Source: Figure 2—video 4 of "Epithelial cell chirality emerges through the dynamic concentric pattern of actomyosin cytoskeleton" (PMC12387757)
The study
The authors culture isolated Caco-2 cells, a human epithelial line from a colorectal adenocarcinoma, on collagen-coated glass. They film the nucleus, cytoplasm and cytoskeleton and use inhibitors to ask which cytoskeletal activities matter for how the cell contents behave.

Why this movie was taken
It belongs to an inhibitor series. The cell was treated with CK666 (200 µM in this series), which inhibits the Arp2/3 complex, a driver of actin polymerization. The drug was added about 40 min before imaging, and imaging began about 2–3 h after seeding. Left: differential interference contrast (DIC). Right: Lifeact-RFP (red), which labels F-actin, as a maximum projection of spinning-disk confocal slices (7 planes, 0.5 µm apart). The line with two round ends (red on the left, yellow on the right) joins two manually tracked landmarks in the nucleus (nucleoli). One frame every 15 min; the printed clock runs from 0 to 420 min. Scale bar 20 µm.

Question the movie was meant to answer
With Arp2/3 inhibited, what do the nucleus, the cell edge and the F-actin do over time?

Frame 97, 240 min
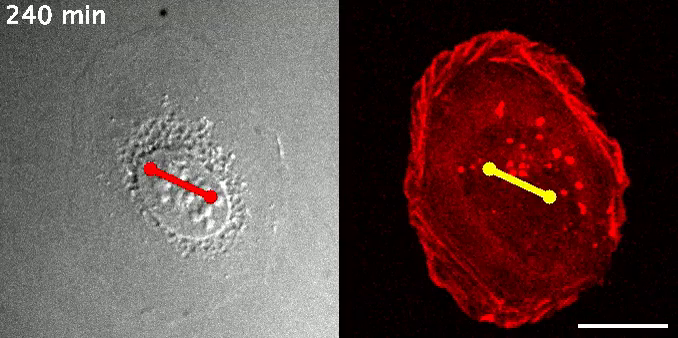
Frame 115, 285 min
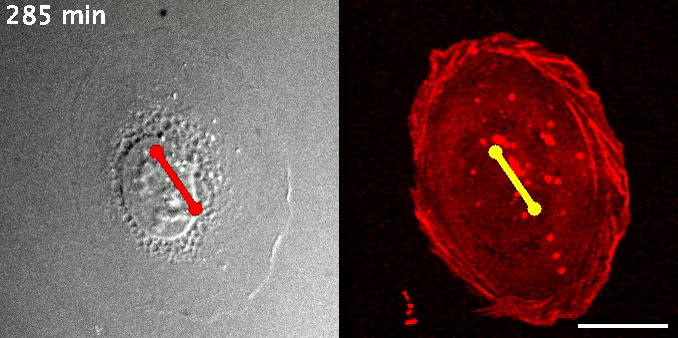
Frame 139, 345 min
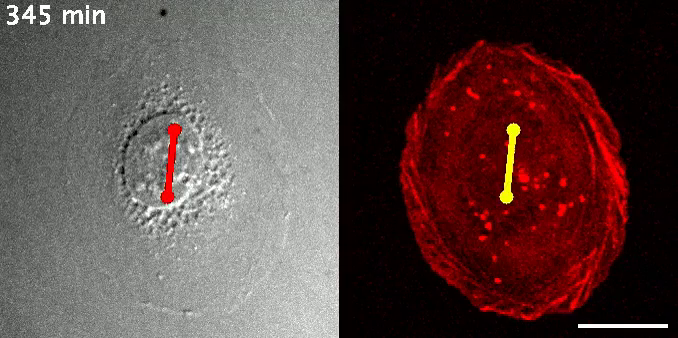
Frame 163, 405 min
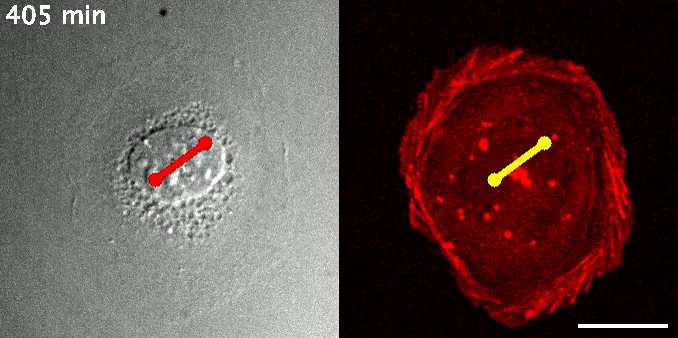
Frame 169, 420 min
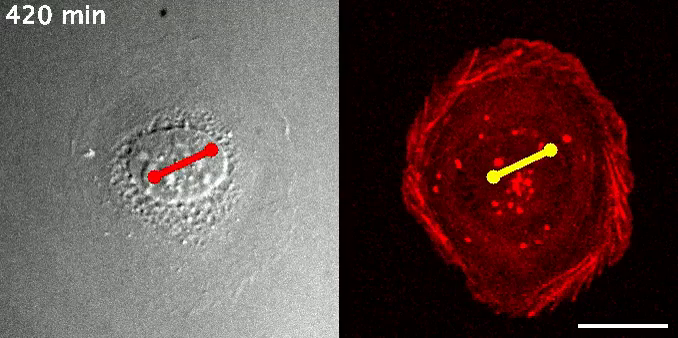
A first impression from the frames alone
A Lifeact cluster holds station at the cell centre while the nucleus spins and circles it. Seen: a compact cluster gathers around 255-285 min, and from 300 to 420 min it stays within roughly 2-3 µm of the same place, near the middle of the cell outline. Over that time other puncta circle as groups and the nucleus turns by about 90°. The nuclear centre passes from lower left of the cell centre to upper left and then to the top, so the cluster goes from above the nuclear centre to below it. The cluster loosens at 420 min. Inference: it may mark the pivot, perhaps actin on recycling vesicles around a centrosome, or an early apical compartment of a lone epithelial cell. The nucleus would then revolve about a pivot as well as spin on its own axis. A passive alternative is that anything at the centre of a rotating flow stays put.

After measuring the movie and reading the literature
Actin dots gather where the nucleus turns
In one epithelial cell treated to block branched-actin assembly, a tight group of actin dots stays near the middle of the cell for two hours, while the off-centre nucleus turns about a point close to the dots.

What is seen in one cell, 1 of 6 movies: from 240-270 min a rosette of Lifeact dots gathers near the middle of the cell and lasts to 420 min. Between 300 and 420 min the central 4 µm holds a bright fraction of 0.25-0.42, against 0.03-0.08 in the next ring. Its centroid wanders 0.9 µm while nucleolar landmarks wander about 4 µm. That search was confined to the site; a free search found the cluster in 6 of 9 images.

The first reader described a nucleus that spins and also circles the cluster. The two motions are largely one. As the nucleus turned 90°, the bearing of the cluster from the nuclear centre turned 104°. The cluster is nearly as still in the rotating nuclear frame (0.93 µm by landmarks, 1.55 by outline) as in the dish, which is what a point near the pole does. The match is imperfect, since the nuclear centre also slides from about 7 to about 4 µm from the cluster.

Whether the cluster is a pivot is untested. A fixed-pole fit puts the pole 1.1 µm from the cluster by landmarks but 0.2 µm from the cell centre by nuclear outlines, so the pixels cannot choose. Earlier, without the cluster, the landmark pole was already 1.5-2.2 µm from the cell centre, which favours passive holding. Against that, the landmark pole moved closer to the cluster site once it formed. Flow does not explain gathering; vesicles at a perinuclear compartment are my inference. Centrosomal actin of the B-cell kind is less likely because CK666 lowers it.

Full behaviour repeats in 0 of 5 other movies. SMIFH2 shows a wandering cluster that comes near the centre; DMSO has late, off-centre clusters; the nocodazole, blebbistatin and microtubule cells show none at the centre. However, a still of a CK666+SMIFH2 cell in the author response has a compact central cluster. Two CK666-exposed cells, one a chosen still, cannot establish a drug effect.

The paper mentions circulating actin blobs and displays such clusters without remark in the passages I read. Its Methods say the nucleus always rotates around its own centre. In this cell the outline centre was 5-7 µm from the cluster until 375 min and circled with a fitted radius of 4.7 µm, residual 1.2 µm: one exception, from hand-read outlines. That is the useful, modest point.

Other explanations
1. Cluster or centrosome actively anchors the nucleus. For: nearly still in both frames; landmark pole moves closer to it. Against: a pole 1.5-2.2 µm from the cell centre exists without it, the outline pole is at the cell centre, and the paper finds rotation persists in nocodazole. About 12%.
2. Centrosomal F-actin itself. For: place and persistence. Against: in B cells CK666 lowers centrosomal F-actin, and here it is several dots. About 10%.
3. Early apical compartment or dorsal microvillus patch. For: overlaps the nucleus in projection at 360-420 min. Against: no z-information or marker. About 20%.
4. Different dots passing through the centre. The rotational correlation meant to test this failed: cluster patch flat at 0.63-0.67, and the outer ring did not return the known rotation. Open, about 30%, compatible with the main reading.
5. Drug-favoured clustering. For: the only two CK666-exposed cells seen (this movie; CK666+SMIFH2 still) have compact central clusters; it is weaker or absent in 5 movies without CK666. Against: one still, chosen by the authors, mixed with a second drug; SMIFH2 alone shows some. Cannot tell, about 30%.
6. Line or display artefact. Against: visible clear of the line in many images. The line does bias central counts. Below 3%.

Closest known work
Nearest opened: PMC12387757 (source, passages and figures). Same: rotating Caco-2 cells, circulating actin blobs, and central clusters displayed in Fig. 2A and author response image 1. Left as new: the time course of one cluster holding station, and an off-centre pole in one cell, where the paper says the nucleus turns about its own centre.
PMC4802043 (opened at keyword passages): centrosomal F-actin tethers the centrosome to the nucleus in B cells; CK666 lowers it and no rotation is described in what I read.
PMC7348834 (opening only): review, centrosomes occupy the centroid of the zone free of actomyosin cortex.
PMC6527183, PMC10942803 (openings only): chirality from organelle positions; no actin cluster mentioned there.
From memory, untested: older fibroblast reports of nuclei rotating while the centrosome stays near the cell centroid.

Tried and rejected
DIC registration between images: several angles disagreed with the landmarks, at 90 and 105 min even in sign, and poles scattered by many µm; not used. Rotational correlation of cluster and outer dots: failed its positive control. Unconstrained cluster search: missed the site in 3 of 9 images from 300 min. Pole from landmarks against pole from outlines: disagree by about 1.8 µm, so no claim that the cluster rather than the cell centre is the pole. Null fit of a rotating model to the cluster itself gave a radius of 1.2 µm, so a small circling of the cluster is not excluded. SMIFH2 central occupancy of 0.39 was checked by eye: a real cluster near the centre at 255-285 min, then hidden partly by the line.

